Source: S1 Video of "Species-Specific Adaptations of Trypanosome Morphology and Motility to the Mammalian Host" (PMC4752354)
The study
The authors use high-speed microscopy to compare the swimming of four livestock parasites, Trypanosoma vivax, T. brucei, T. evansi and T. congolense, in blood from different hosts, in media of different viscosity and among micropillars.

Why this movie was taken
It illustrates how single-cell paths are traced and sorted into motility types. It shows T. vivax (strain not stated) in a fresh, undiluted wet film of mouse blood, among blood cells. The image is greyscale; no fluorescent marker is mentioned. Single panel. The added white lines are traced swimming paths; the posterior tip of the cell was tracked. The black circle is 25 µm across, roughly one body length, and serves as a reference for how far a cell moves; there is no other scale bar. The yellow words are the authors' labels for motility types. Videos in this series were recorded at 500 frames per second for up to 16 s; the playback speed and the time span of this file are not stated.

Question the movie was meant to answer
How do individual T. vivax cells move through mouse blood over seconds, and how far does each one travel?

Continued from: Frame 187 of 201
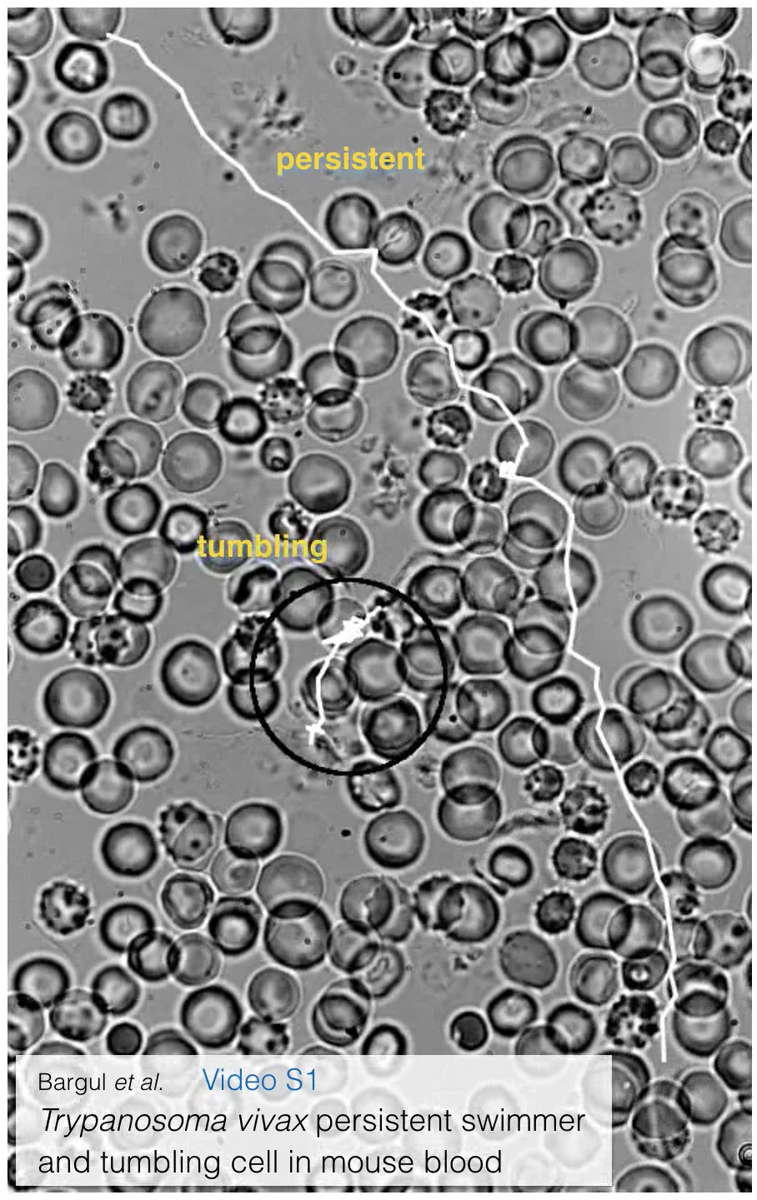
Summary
*Trypanosoma vivax* swims by bending its whole slender body with an attached flagellum. In *T. brucei*, tip-to-base waves pull the cell flagellum first, and interspersed reversed waves reorient it or make it tumble (PMC3499580). Only frame numbers are available as times.

Between frames 1 and 49 the persistent cell left open plasma and entered the red-cell crowd, its anterior end leading and its posterior tip travelling about 50 µm. By frame 96 it had gone about 75 µm, then stalled while still active until about frame 115. During the stall its front withdrew from one gap and swung into another. It escaped along a plasma gap, reaching about 105 µm by frame 145 and 150 µm by frame 187.

The tumbling cell made one short swim, mainly between frames 25 and 73, then worked its posterior tip into a second knot about 15 µm from its start. A last short move, around frames 178 to 183, left it about 19 µm away. Two untracked cells also travelled: the lower-left one stalled at an echinocyte and then broke free, and the upper-left one flexed nearly in place before swimming out of the field. Nearby red cells creased, turned or shifted, so neighbours probably both obstruct and guide the parasites. Red cells away from the swimmers drifted at most a few micrometres, so bulk flow cannot explain the long path.

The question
The movie answers this partly. For the two tracked cells the contrast in distance is clear. By frame 187 the persistent cell had travelled about 150 µm net, roughly six body lengths, while the tumbling cell ended about 19 µm from its start, within the 25 µm circle. Frame 96 already separates them, and frames 96 to 145 show that persistence can include a stall.

Speeds cannot be measured without a time base. If the file comes from one recording of at most 16 s, the persistent cell averaged at least about 9 µm/s net. Two traces cannot show how common each type is, and flagellar wave direction is not resolved here.

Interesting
1. The persistent cell knotted its path around frames 91 to 115 while its front changed route, then escaped; an untracked parasite likewise stalled at an echinocyte and escaped. One *T. vivax* cell can switch states: the study's S2 movie shows a long path interrupted by a tumbling knot. Whether this stall is such a phase or a search for a gap is open. The stall and rerouting are seen, their cause is not. Longer tracks at full frame rate, scored for wave direction, would test this.

2. The tumbling cell's second knot lies among packed red cells, with a probable anterior process still moving. It may be trapped rather than intrinsically a tumbler. However, in *T. brucei* tight obstacles favour sustained backward swimming out of traps (PMC3499580), which this cell does not show. Confidence is low with one cell. Following such cells in diluted blood, or comparing local red-cell density at knots and along runs, would separate the two.

3. Red cells creased or narrowed as parasites passed, and one echinocyte was rounder and smoother on one side after passage (frame 145), still so at frame 187. Swimming may exert enough force to deform host cells, although rolling, tilting or overlap in focus could mimic this. Confidence is moderate for contact, low for true reshaping. Membrane-labelled red cells imaged in three dimensions, or chemically stiffened ones, would test it.

